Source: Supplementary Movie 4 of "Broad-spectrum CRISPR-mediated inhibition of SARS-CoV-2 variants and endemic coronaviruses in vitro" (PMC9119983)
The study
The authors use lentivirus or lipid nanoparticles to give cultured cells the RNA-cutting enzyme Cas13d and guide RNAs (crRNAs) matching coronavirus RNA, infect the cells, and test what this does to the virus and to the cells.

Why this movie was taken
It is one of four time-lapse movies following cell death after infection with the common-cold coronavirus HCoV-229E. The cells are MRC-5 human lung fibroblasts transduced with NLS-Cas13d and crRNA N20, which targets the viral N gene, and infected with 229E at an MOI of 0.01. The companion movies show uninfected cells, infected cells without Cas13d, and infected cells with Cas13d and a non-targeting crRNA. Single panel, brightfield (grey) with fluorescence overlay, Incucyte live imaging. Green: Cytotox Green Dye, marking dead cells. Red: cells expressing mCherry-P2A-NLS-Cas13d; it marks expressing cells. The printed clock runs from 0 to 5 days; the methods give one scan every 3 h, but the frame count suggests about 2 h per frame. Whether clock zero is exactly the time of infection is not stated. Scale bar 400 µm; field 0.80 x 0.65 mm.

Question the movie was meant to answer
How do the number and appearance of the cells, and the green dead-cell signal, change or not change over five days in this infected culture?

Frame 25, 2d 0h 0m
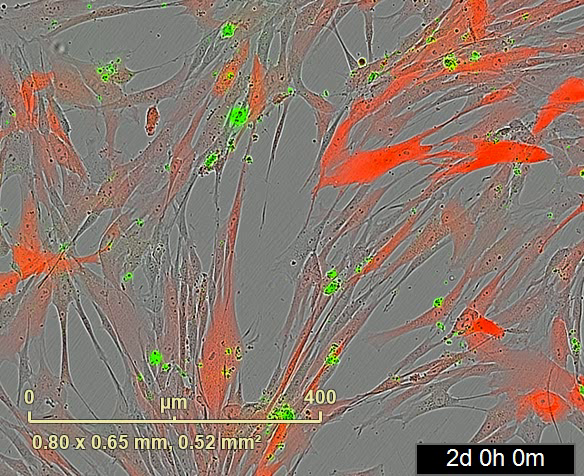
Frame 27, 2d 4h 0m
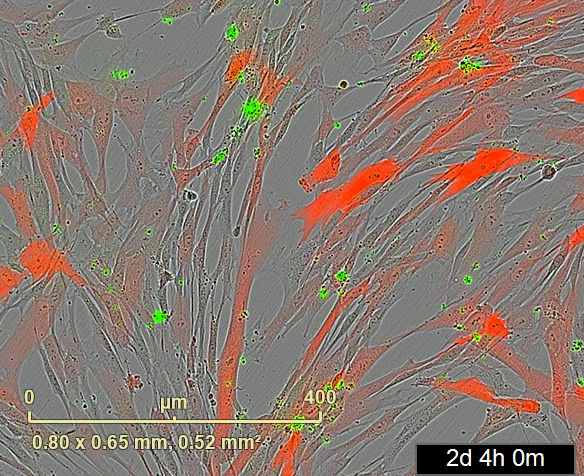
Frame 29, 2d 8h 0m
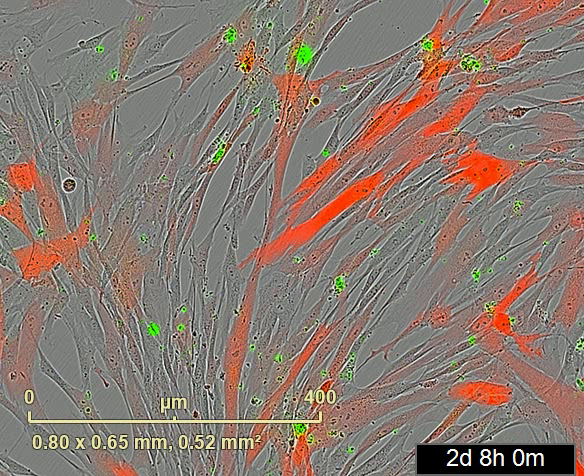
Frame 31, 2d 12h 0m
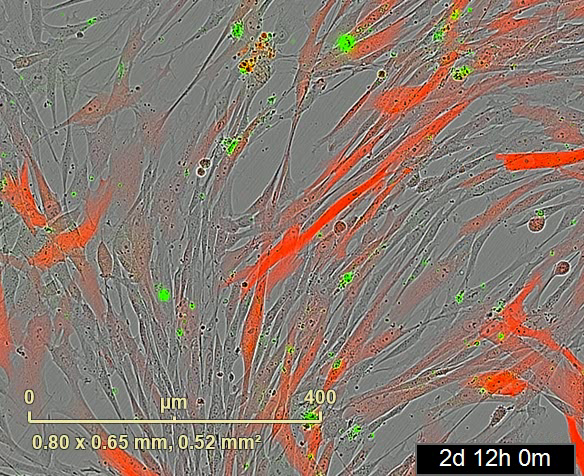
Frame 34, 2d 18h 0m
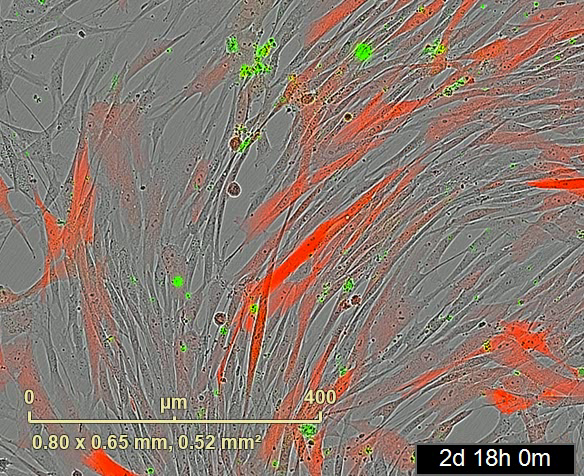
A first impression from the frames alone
MCherry-dim fibroblasts take over one half of the sheet and survive infection beside the labelled half. Frames: early left-hand strands are largely labelled. After about 2d, dim, slender, tightly parallel cells fill the left half, while the right half stays mostly labelled. Earlier notes put the left labelled share at roughly 75% falling to 30%. The dim half does not collapse, although both infected comparison cultures do by 3d12h-5d. Knowledge: cells with too little Cas13d should remain permissive. Inference: dim cells may be sheltered because expressing neighbours make little virus, may carry enough Cas13d below detection, may make interferon, or were never reached. A faster-growing low-expressing lineage could explain the takeover. If so, protection may not require every cell to be highly armed.

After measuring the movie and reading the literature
Dim cells survive beside Cas13d-bright cells, without taking over
In one virus-infected fibroblast culture armed with a virus-cutting enzyme, patches showing little or no red enzyme marker stayed intact to day 5, but the unlabelled share of the whole field stopped growing after about day 2.7, and the dim cells may simply carry amounts of enzyme too low to see.

What cannot be tested comes first: this movie shows neither virus nor guide RNA, no lineages were tracked, and there is one N20 field. Cause is therefore open.

Lung fibroblasts given Cas13d and a guide against the 229E N gene survive infection. The first reader saw that many survivors on the left show little red marker and proposed that unarmed cells take over, sheltered by armed neighbours.

Survival of dim patches is seen. At day 5, 33 of 35 dim tiles were undamaged, beside 59 of 63 red ones and 120 of 122 in uninfected cells. Infected wild-type and non-targeting cultures collapse; the tile test itself flags only 31 of 76 unlabelled wild-type tiles and is unusable in the sparse non-targeting culture. The dim zone is not perfectly healthy: from 3.5 days its dead-cell signal averages 0.64% against 0.34% in uninfected cells, above them in 10 of 19 frames, though below infected wild-type in all 19.

The split is seen too: labelled share was 0.59 and 0.60 at 1.5 days, and 0.30 left against 0.83 right at day 5. A continuing takeover is not. Across the field, the labelled fraction falls from 0.62 to 0.53 between days 2 and 2.7, then stays at 0.53-0.56. Dim tiles do increase afterwards, 26 to 35, but red tiles also increase, 50 to 63: the halves segregate. The sheet also drifts right; a left window moved with it stays at 0.36-0.39 or recovers to 0.50, depending on the speed assumed. What remains is one episode at about 1.7-2.7 days, when pale and grey cells fill gaps. Division, immigration and fading label were not separated.

Why dim cells live is inference. Most likely they are the low end of a graded population: strands run from red to grey, and the paper's flow cytometry, with another pseudotype, shows a continuum with few negatives. The well also makes 95-97% less virus. Against this, the most infected cells in the paper's single-cell data are low in Cas13d, though many low cells carry almost no viral RNA.

The paper reports whole-culture survival and prints grey cells among red ones without comment. The nearest work sheltered susceptible MRC-5 from 229E in a chambered chip, but not in ordinary wells, with a far larger inoculum.

Verdict: survival of dim patches confirmed in one field; continuing takeover not; sheltering untested.

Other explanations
1. Sheltering of truly unarmed cells by armed neighbours (less virus made, or virus absorbed): about 20%. FOR: dim patches survive while both infected controls die. AGAINST: no infection readout; in PMC13542517 susceptible MRC-5 mixed with 60-80% non-susceptible cells in ordinary wells were depleted by day 7 (far larger inoculum; knockdown cells cannot absorb virus).
2. Not yet reached, or only starting to die, by day 5: about 15%, overlapping with 1. FOR: dim-zone green averages about twice mock in frames 43-61; N20 death is slightly above mock at days 4-5 (Fig. 2f). AGAINST: 33 of 35 dim tiles intact at frame 61; red zones carry as much green or more in the sampled frames.
3. Interferon: about 5%, no readout; infected NT and wild-type are not saved.
Origin of the dim side (separate question): (a) faster growth of low expressers, possible at 1.7-2.7 d only; RfxCas13d collateral activity slows target-bearing cells (PMC10049998), not measured here. (b) Label dilution or silencing: left patch median red falls 14.8, 8.4, 5.1, 2.5 (frames 21, 29, 33, 43), which fits, but identities were not tracked. (c) Immigration and drift: drift measured approximately.
Display: a floor hiding weak mCherry is likely; bleaching or gain loss is unlikely since right-side red rises.

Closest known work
PMC13542517 (opened), nearest: 229E in MRC-5 mixed with graded non-susceptible cells; susceptible cells are sheltered at 80% in a chambered chip, not in ordinary wells. Differs: receptor knockdown, high inoculum. Left as new: survival of marker-dim patches beside Cas13d-bright ones in an open well at low MOI, one field, susceptibility unproven.
PMC10049998 (opened passages): RfxCas13d collateral activity slows proliferation and depletes target-bearing cells in a mixture; no virus.
PMC5922976 (opening only): CRISPR herd immunity in bacteria.
PMC9119983 (source, opened): whole-culture protection and single-cell Cas13d/viral RNA at 24 h; not the fate of dim cells.

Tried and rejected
My first statement that dim-zone death is no higher than in mock was wrong for late frames and is withdrawn. The tile damage test is not valid for NT and has low sensitivity for wild-type debris. Dense optical flow gave no output; the first drift attempt failed and was redone; drift speed is uncertain, so the co-moving result is given at two speeds. Individual cells and lineages were not counted or tracked: they overlap at about 2 h steps. Stripe spacing did not separate the sides. Frame 62 duplicates 61.

